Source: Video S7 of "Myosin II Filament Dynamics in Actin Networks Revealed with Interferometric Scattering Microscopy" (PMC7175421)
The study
The authors rebuild a minimal cell-free cortex from purified proteins. Chicken breast actin filaments are tethered by a linker protein (HKE) to a supported lipid bilayer on glass, and chicken breast muscle myosin II filaments and ATP are added. They follow it with interferometric scattering (iSCAT) microscopy, a label-free method whose contrast scales with molecular mass.

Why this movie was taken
It is a close-up of myosin II filaments on the actin network, linked to the kymograph analysis of binding. There is one greyscale panel and no fluorescent label. Scattering objects give negative contrast (dark); myosin II filaments scatter more strongly than actin and average about 0.5 µm long. Such sequences were median filtered to remove static structures, so bright patches may be a subtraction effect (our inference). It was probably taken with the 635-nm setup at about 5 effective frames per second. The printed clock runs from 0 to 35 s. Scale bar 1 µm. The ATP level or time point of this clip is not stated.

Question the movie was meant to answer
How do individual myosin II filaments behave on the actin network over time: do they stay, move or leave, and for how long?

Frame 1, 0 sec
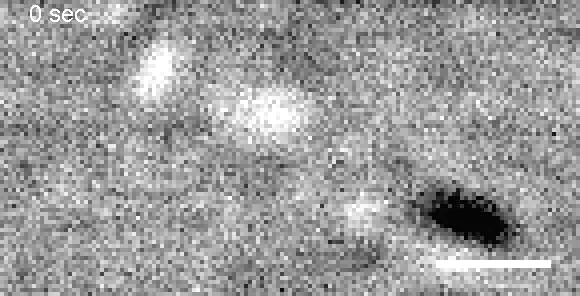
This is a minimal cell cortex: actin filaments tethered by the linker HKE to a fluid lipid bilayer, with muscle myosin II added as the motor. Myosin II molecules assemble tail to tail into bipolar filaments with heads at both ends. Each head binds actin, makes its power stroke as it releases phosphate and ADP, and detaches when it binds fresh ATP. A single muscle myosin head spends only a small part of its cycle attached, so a filament's dwell depends on how many heads it has and on the ATP supply. With enough heads engaged it can walk along actin or pull filaments together; with too few it should fall off. The clip asks which of these individual filaments do, and for how long.

At 0 s one strongly scattering, elongated object, roughly 0.8 µm long, lies on the network. Allowing for optical blur, that fits a single myosin II filament, though a small cluster cannot be excluded. One frame cannot show whether it is bound firmly or moving. The actin is essentially invisible because median filtering removes whatever stays still. For the same reason the bright patches are probably sites that myosin occupies for much of the sequence but not now, rather than objects present at this moment.

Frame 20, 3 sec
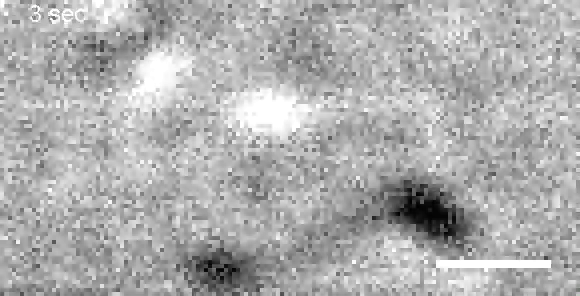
The large myosin II filament stays bound for the whole interval and travels, so it is neither parked nor just visiting. It advances about 0.35 µm in a little over 3 s, roughly 0.1 µm/s, in small steps that mostly follow its long axis and add up in one direction, while it rocks by 10–20°. This fits heads walking along an actin track better than free diffusion, although the actin beneath could instead be carrying it. Unloaded muscle myosin moves actin at micrometres per second when ATP is plentiful, so scarce ATP or heads pulling on oppositely oriented actin may be slowing it.

A faint extension flickers several times at the end that faces the travel, more often toward the end of the interval. Because static actin is filtered out, it may be a loose actin filament or bundle shifting under the leading heads. A smaller, weaker scatterer appears within the last second where there was none, probably a short myosin filament landing from solution. At 3 s a faint line runs from near it to the same leading end, which suits displaced actin, although a single frame does not show that the two are joined.

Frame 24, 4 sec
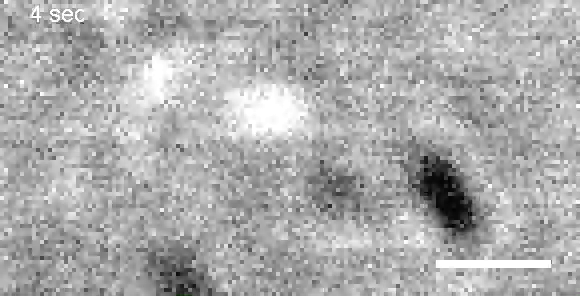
The large myosin II filament stays bound but swings. Within one frame, about 0.2 s, the end that had been leading its travel sweeps roughly 0.4 µm and its axis turns some 40°, while its trailing end barely shifts. It then turns back by about 10°, sits some 0.1–0.2 µm behind where it was, and its forward travel stalls. This fits an abrupt pivot: heads at the trailing end probably kept their grip while those at the leading end let go, or the actin they held was released.

The faint line that met the leading end disappears with the swing, supporting a mobile actin filament or bundle, perhaps one under tension, but whether its release caused the turn is not shown.

The smaller scatterer remains, reorienting and moving about 0.4 µm away toward the field edge, so it engaged the network, though loosely. A still weaker one appears between the two and jumps back and forth by 0.3–0.4 µm without net progress, more like thermal motion of a tethered short myosin or loose actin than walking.

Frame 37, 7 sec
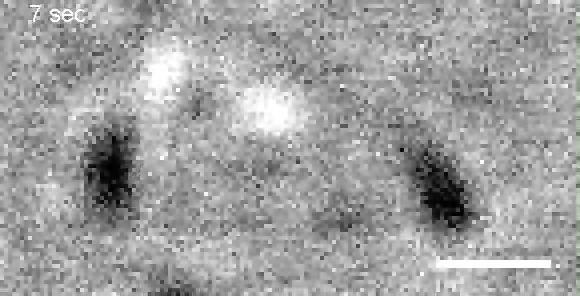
A second large myosin II filament joins the network in the last half second, at a site that was empty until then. It arrives at nearly full contrast, about 0.8 µm long, so it more likely landed from solution as a preassembled filament than grew in place from smaller pieces. A fast hop from outside the field is also possible. Whether enough of its heads have engaged actin to hold it is not yet known.

The first large filament stays bound but no longer travels: it rocks and shifts by about 0.1 µm or less and ends almost where it began. Its heads are probably gripping actin in a balanced tug-of-war, or have reached a point where the track resists them; slow ATP-dependent release could also hold it.

The smaller scatterer retreats to the field edge within about a second and stays partly visible there. The weakest one fades and returns while wandering about 0.3 µm, still consistent with a loose tether.

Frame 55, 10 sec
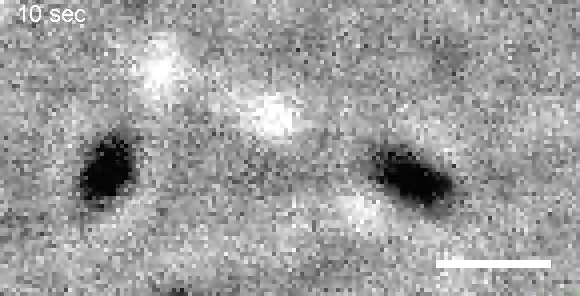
Both large myosin II filaments stay bound throughout, so the newcomer was not a brief visitor: it has lasted more than 3 s and probably has several heads engaged. The two behave differently. The filament farther from the weakest scatterer turns by roughly 45° early on, then swings part of the way back, while its centre stays within about 0.1 µm. That suggests a grip near its middle, or balanced attachments on both sides that let it pivot.

The other filament first rocks back and forth in place. In about the last second it swings flatter and shifts roughly 0.25 µm, nearly along its new axis, toward its partner. Heads may have released one attachment and engaged another track, or the actin beneath may have recoiled; no connection between the two filaments is visible.

The weakest scatterer flickers, then gives way to a bright patch near its former site. This would fit median subtraction of a frequently occupied site that is now vacated, although a fringe from the nearby filament could contribute.

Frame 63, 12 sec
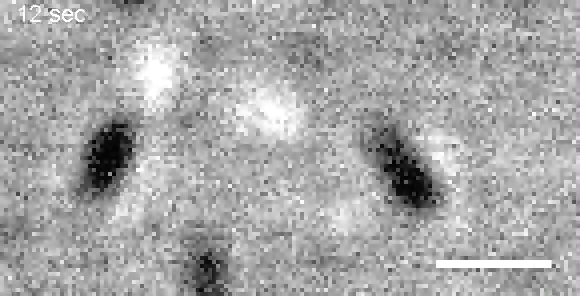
Both large myosin II filaments stay attached, for about 12 s and 5 s so far, yet neither travels far. The filament that had swung flatter now turns back by roughly 25–30°, unevenly and with a brief reversal, while its centre shifts only about 0.1 µm. That weakens my earlier suggestion that it had engaged a new track. A reversible pivot on a few holding heads, or on mobile actin, fits better. Its end nearer the partner finally looks fainter and drawn out, probably because fewer heads pin that end and it sweeps during the exposure.

The other filament keeps its orientation and, later in the interval, creeps about 0.1 µm along its long axis. This may be slow walking, but the step is too small to exclude jitter or moving actin.

A weaker scatterer comes further into view from the field edge, covering about 0.3 µm with an early reversal. It is probably a shorter, loosely held myosin, possibly the one that left earlier, though its identity was not tracked.

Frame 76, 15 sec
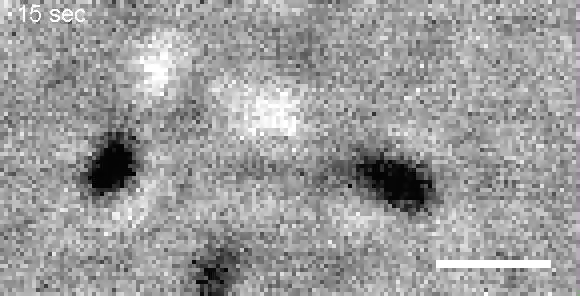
Both large myosin II filaments remain bound, now for about 15 s and 8 s, and the one that had been pivoting swings again. Its end farther from the partner stays within about 0.1 µm, while the nearer end sweeps roughly 0.3 µm and the axis flattens by about 30–35°. Most of this turn comes in the first second; it then partly reverses before flattening again. This supports the earlier idea of uneven grip: heads at the far end probably hold while those nearer the partner release and rebind, although shifting actin could also swing that end.

At 15 s a faint line runs from the mobile end toward the partner, for perhaps 1 µm. It may be an actin filament or bundle pulled out of its static, filtered position, but a single frame does not show that it is under load.

The partner only jitters by about 0.1 µm, with no clear walking. The weaker scatterer stays and reorients within about 0.2 µm, as a loosely tethered myosin might.

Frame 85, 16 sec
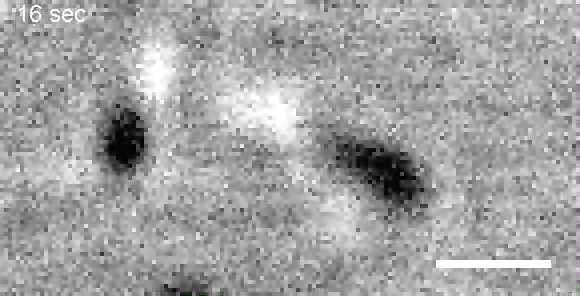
Both large myosin II filaments stay bound, and after rocking in place for most of the interval they both shift abruptly in its last 0.2 s. The one that had only jittered jumps about 0.25 µm, nearly along its long axis, and ends more upright and compact. At over 1 µm/s this is far faster than the earlier creep, so release of a holding attachment and recoil is a better guess than steady walking. In the same step the pivoting filament shifts a little over 0.1 µm toward it and blurs out at its nearer end, so the distance between them shrinks by about 0.25 µm. Shared actin under tension could couple them, but one coincidence could be chance. The faint line between them vanished more than a second earlier, so it gives no visible link.

A weak scatterer beside the pivoting filament appears in only one frame, perhaps a short myosin that failed to engage. The loosely held one withdraws to the field edge, moving rather than clearly detaching.

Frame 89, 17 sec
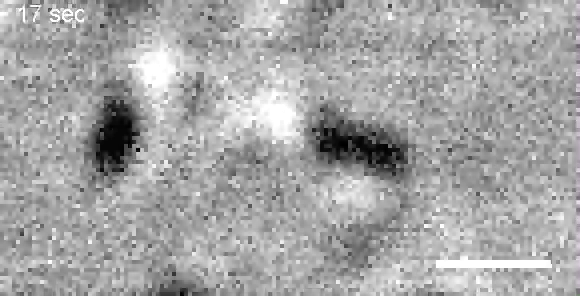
The pivoting myosin II filament now makes its fastest advance so far while turning back and forth. Its centre moves about 0.3 µm toward the partner in 0.8 s, nearly 0.4 µm/s, and mostly along its own long axis. On the way it steepens by about 25°, then in one step of roughly 0.2 s swings back by about 35°, with both ends sweeping nearly 0.3 µm in opposite senses. A burst of walking along a nearly parallel track would fit the direction of the advance. The uneven, swinging progress fits equally well with heads at the two ends letting go and rebinding in turn, or with the actin beneath being pulled in. My earlier idea of a lasting grip at the far end no longer holds, since that end now moves as much as the other.

A faint curved line now leads away from the far end, after a weak spot appeared nearby one frame earlier. It may be displaced actin or a loosely held short myosin.

The partner keeps its place within about 0.1 µm after its jump and looks elongated again, so its compact shape was probably a brief change of orientation rather than loss of myosin. The loosely held scatterer persists at the field edge.

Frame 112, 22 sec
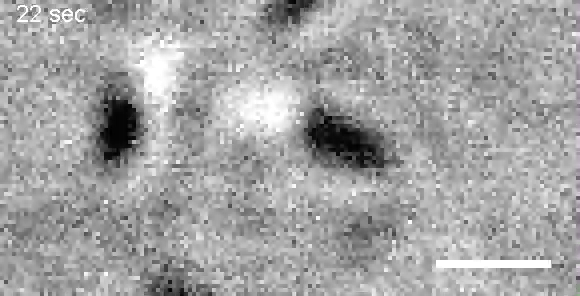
Both large myosin II filaments stay bound, now for about 22 s and 15 s, in a spell of rocking with little sustained travel. The pivoting filament flattens by about 15°, then gradually steepens to some 10° beyond its starting angle; its centre ends only about 0.15 µm nearer its partner, which itself mostly jitters by about 0.1 µm. Such long dwells suit many heads sharing the load, with net force nearly balanced.

A faint curved line comes and goes at the pivoting filament's far end, pointing in different directions, and a weak spot reappears about 0.7 µm from the filament. The recurrence strengthens the case for mobile material held nearby, perhaps a loose actin filament waving from that end; a short tethered myosin could explain the spot.

A strong scatterer appears between two frames, at about 17.5 s, at the field edge nearest the pivoting filament, and stays in every frame to the end of the interval. It is probably another bound myosin II filament, partly outside the field; whether it landed or hopped in is not shown. The older loosely held one still hovers at the opposite edge.

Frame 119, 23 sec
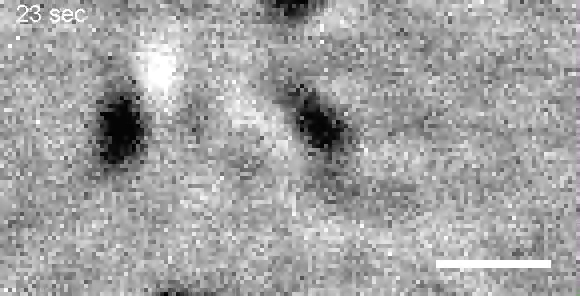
Both large myosin II filaments stay bound, now for about 23 s and 16 s, but the pivoting one swings hard. It creeps slightly toward its partner, then steepens by about 25–30°, mostly within roughly 0.4 s. Its far end sweeps some 0.4 µm, and its centre ends about 0.25–0.3 µm closer to the partner. Turning and shifting together fit heads at the far end letting go while others hold, or the actin beneath moving and carrying the filament.

The near end now reaches the bright site that has lain ahead of the filament since the start. The site shrinks to a streak and the filament's strong core looks shorter, as expected if the two overlap and median subtraction cancels part of the myosin's signal. The shortening is therefore probably not lost myosin.

A faint curved tail runs on from the far end, with a shorter one at the near end. It may be a mobile actin filament or bundle on which the motor sits.

The partner only jitters. The loosely held myosin drifts into view, then withdraws to the edge again.

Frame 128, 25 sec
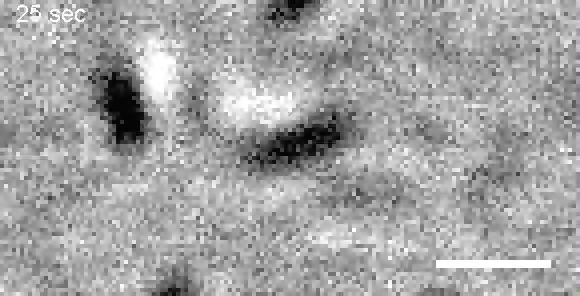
Both large myosin II filaments stay bound, now for about 25 s and 18 s, and the pivoting one makes its biggest turn yet. Within about 0.2 s its axis rotates by roughly 60–70°. The end farther from its partner stays within about 0.1–0.2 µm, while the nearer end apparently sweeps about 0.6 µm. That free end then swings away by some 45–50° and returns within about 0.4 s, before settling flatter. A reversible swing this fast looks more like a motor held by a few heads at one end and turned by thermal motion or recoil than like walking.

The faint tail stays near its old place as the filament turns away, so my guess that motor and tail moved as one is weakened; it may be separate loose actin. The bright site beside the filament opens up again where its near end had lain, fitting a vacated site where subtraction had been cancelling part of the myosin.

The partner tilts by about 25–30° and drifts 0.15–0.2 µm, mostly along its axis: perhaps slow walking, perhaps shifting actin.

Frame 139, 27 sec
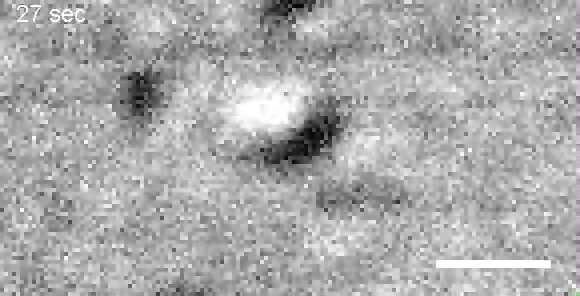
The partner myosin II filament keeps its hold and moves onto the bright site beside it, after staying bound for at least 20 s. Over about 2 s it jitters back and forth, turns by some 55° and ends about 0.3 µm nearer the pivoting filament. As it does so it appears to shrink to a compact spot and to weaken by nearly half, while the bright site disappears. The two losses match: adding back the brightness the site had before leaves the partner's total signal lower by only about 15%. So subtraction of a site that something often occupies probably hides much of it, and the fading is no evidence of heads letting go or subunits leaving. Some tilt away from the bilayer could add to it, since iSCAT contrast also depends on height.

The pivoting filament keeps its place within about 0.1 µm, far calmer than before, so both ends may be engaged again. Its slight bend could come from the bright site beside it. A faint streak about 0.7 µm long persists nearby, perhaps loose actin or a short myosin. The loosely held myosin enters view briefly, then mostly withdraws.

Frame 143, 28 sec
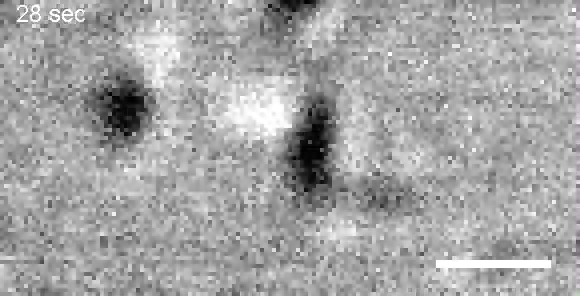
The partner myosin II filament slips off the bright site again and stays on the network. It remains faint for about 0.6 s while it lies over the site and turns, then shows strong contrast within about 0.2 s, some 0.25 µm farther from the pivoting filament, as the bright site reappears behind it. Most of the fading and recovery therefore follows from where it sits. A smaller dip remains in two frames even after allowing for the site, and probably reflects blur or tilt while it swings on few heads. Mass could not plausibly be lost and regrown so fast, though rapid replacement by another filament is not excluded. The back-and-forth shows that its grip lets it shuttle a few tenths of a micrometre without detaching.

The pivoting filament steepens, partly reverses, then ends about 50° steeper. Its end nearer the partner sweeps roughly 0.5 µm while the other moves about 0.2–0.3 µm, so its calm was temporary and that end was released again. The faint streak also reorients, confirming that it is mobile, whether loose actin or a short myosin.

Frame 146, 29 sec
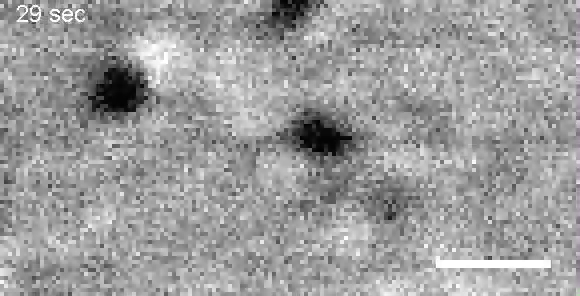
Both large myosin II filaments stay bound, for about 29 s and 22 s so far, and the pivoting one turns again by roughly 70° in about 0.6 s, always in the same direction. It first becomes faint and drawn out, as if swinging during the exposure, then recovers strong contrast and makes its largest turn, about 40°, in the last 0.2 s. Both ends move, while the centre shifts only some 0.15 µm. This looks more like pivoting on a few heads near the middle than on one held end, though moving actin could also turn it.

The turn carries its end nearer the partner onto the bright site, which dims sharply at that moment, while the filament's outline becomes shorter. The hidden end and the lost brightness probably cancel each other, so the short outline is not a shorter filament.

The partner dims slightly, then regains contrast about 0.15 µm away. It remains compact, perhaps because it still borders or partly covers its own bright site, and it shows no sign of release. The faint streak shrinks to a weak spot near its former position.

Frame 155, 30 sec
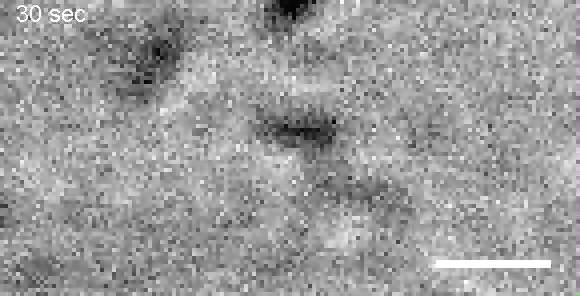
Both large myosin II filaments move onto the bright sites ahead of them and fade there, while staying on the network, for about 30 s and 23 s so far. The pivoting filament shifts nearly 0.25 µm toward its partner and settles along its site. Its visible signal halves, but adding back the site's earlier brightness leaves it almost unchanged in strength and about 0.8 µm long, so the loss is cancellation by the median filter rather than detachment. The scatterer at the field edge keeps its contrast, which also argues against a general focus change.

The partner stays compact for most of the interval, lengthens, and in the last 0.2 s swings by roughly 60–70° and shifts about 0.25 µm onto its own site, where most of its signal is hidden in the same way. A swing this abrupt without loss suits a few holding heads while others release and rebind, or moving actin. That each filament ends on a site already marked in the subtracted background suggests these are places where myosin dwells for long.

The faint streak beside the pivoting filament returns and changes angle, so the weak spot was not its disappearance; it still fits loose actin or a tethered short myosin.

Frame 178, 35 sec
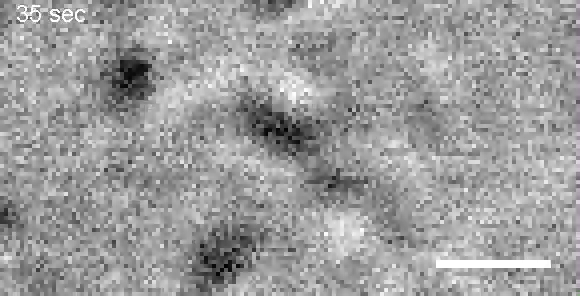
The pivoting myosin II filament has come to rest. Over about 4.5 s its centre creeps only about 0.1 µm and its axis stays within about 10°, once the hidden part over its bright site is allowed for; its uneven, weak look is mostly subtraction. Heads at both ends probably now hold, perhaps at an actin crossing. The mobile streak lines up with its far end to form a bent chain about 1.8 µm long, which strengthens the case for a shared actin filament or bundle.

The partner stays beside it, lying partly over its own site so that only one end shows, as a compact spot. It nearly disappears for one to two frames several times between 31 and 33 s and returns each time. These dips are too deep to be cancellation alone; fast swings or brief lifting are likelier than repeated exchange.

A third elongated scatterer, weaker than the first two, appears within one frame at about 31 s, some 0.4 µm from where the loosely held myosin was last seen. It may be that myosin returning or a new arrival. It swings by 50–90° between many frames while its centre keeps within about 0.2 µm, suggesting another pivoting attachment.

The strong scatterer at the opposite field edge, bound since about 17.5 s, slips almost out of view by 34 s; it may have moved off or detached.

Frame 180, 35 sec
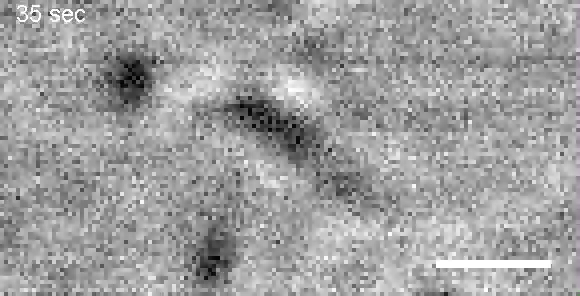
Both long-lived myosin II filaments and the newest one remain bound as the clip ends, so the dwells of about 35, 28 and 4 s are lower limits. In the last 0.4 s the newest filament first flattens by about 25°, then swings the opposite way by nearly 60° in one frame, while its centre shifts only about 0.1 µm. This extends the pivoting pattern: a few heads probably hold while the rest release and rebind. A faint line now runs from its upper end toward the pivoting filament, perhaps actin moved along with it, but within this interval it appears in only one frame.

The pivoting filament keeps its direction and its place, within about 0.05 µm, so it is still at rest over its bright site. The bent chain behind it straightens into a nearly continuous line about 1.7 µm long, as an actin filament or bundle under tension might, though thermal bending could also relax this way. The partner shifts about 0.1 µm and returns, which is jitter on a holding attachment, not walking.

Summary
Bipolar myosin II filaments carry many heads that bind, pull and release actin in turn, so a filament can stay attached while individual heads let go. One filament is bound at 0 s and a second appears within one frame by 7 s, probably from solution. Both remain at 35 s. Another strong scatterer holds at the field edge from about 17.5 to 34 s, and a third, weaker filament is present from 31 s. A loosely held scatterer hovers at the opposite edge from about 3.5 to 27.5 s; the third filament later appears close to it and may be the same one.

The two long-lived filaments rock, pivot and jump, with swings of up to about 70°, yet they also travel. The first ends about 1.95 µm from its start (about 0.06 µm/s on average), and the second moves about 0.85 µm between 10 and 35 s (about 0.03 µm/s). Travel comes in bursts, the clearest being nearly 0.4 µm/s for about a second near 17 s, between pauses of several seconds. It is largely along their long axes until about 22 s, and the distance between their centres falls from about 2.6 to 1.2 µm. From about 30 s the first one rests. Slow walking or actin flow could explain the travel. Faint, changing lines suggest that some actin moves too.

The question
The movie answers this partly. The long-lived filaments stay and move, by bursts mixed with pivots and pauses, and neither is seen to leave. Dwells are therefore lower limits: at least 35 s, 28 s and 4 s. The edge scatterer slips out of view after about 16 s, by movement or release. Their fading near 27 s and after 30 s is mostly not release: it comes when they cover bright sites, and adding back each site's earlier brightness recovers most of their signal. The frames at 0, 10, 17, 22, 28 and 35 s show persistence and net travel; 25–30 s shows pivoting and the move onto the bright sites. The faintest scatterers come and go within seconds, and the field edge prevents reliable dwell times for others. So few filaments cannot give a dwell distribution, ATP is not stated, and filtered-out actin leaves walking and carriage by actin unresolved.

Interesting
1. The two long-lived filaments converge, and near 16 s both jump in the same frame. They could be walking toward a shared actin structure or be drawn together by local contraction. The convergence is clear, the cause uncertain. Sparse fluorescent actin marks imaged alongside iSCAT would separate walking from flow.

2. Both filaments end on sites that were bright from the start. A bright site in median-subtracted data marks where a scatterer sits for most of the sequence used, so these are probably long-lived stopping places, such as actin crossings, and perhaps where these same filaments stay after the clip. The cancellation is well supported; what makes the sites special is a guess. Unfiltered data, plus an actin map and many tracks, would test this.

3. Filaments pivot by tens of degrees within a frame yet stay bound, and a faint line joins the first one's rear by 35 s. A few heads may hold while others release, or actin may recoil. The pivoting is clear; the mechanism is a guess. Faster imaging, end-labelled myosin and varied ATP would help: if head release sets the pivots, their frequency should rise with ATP.

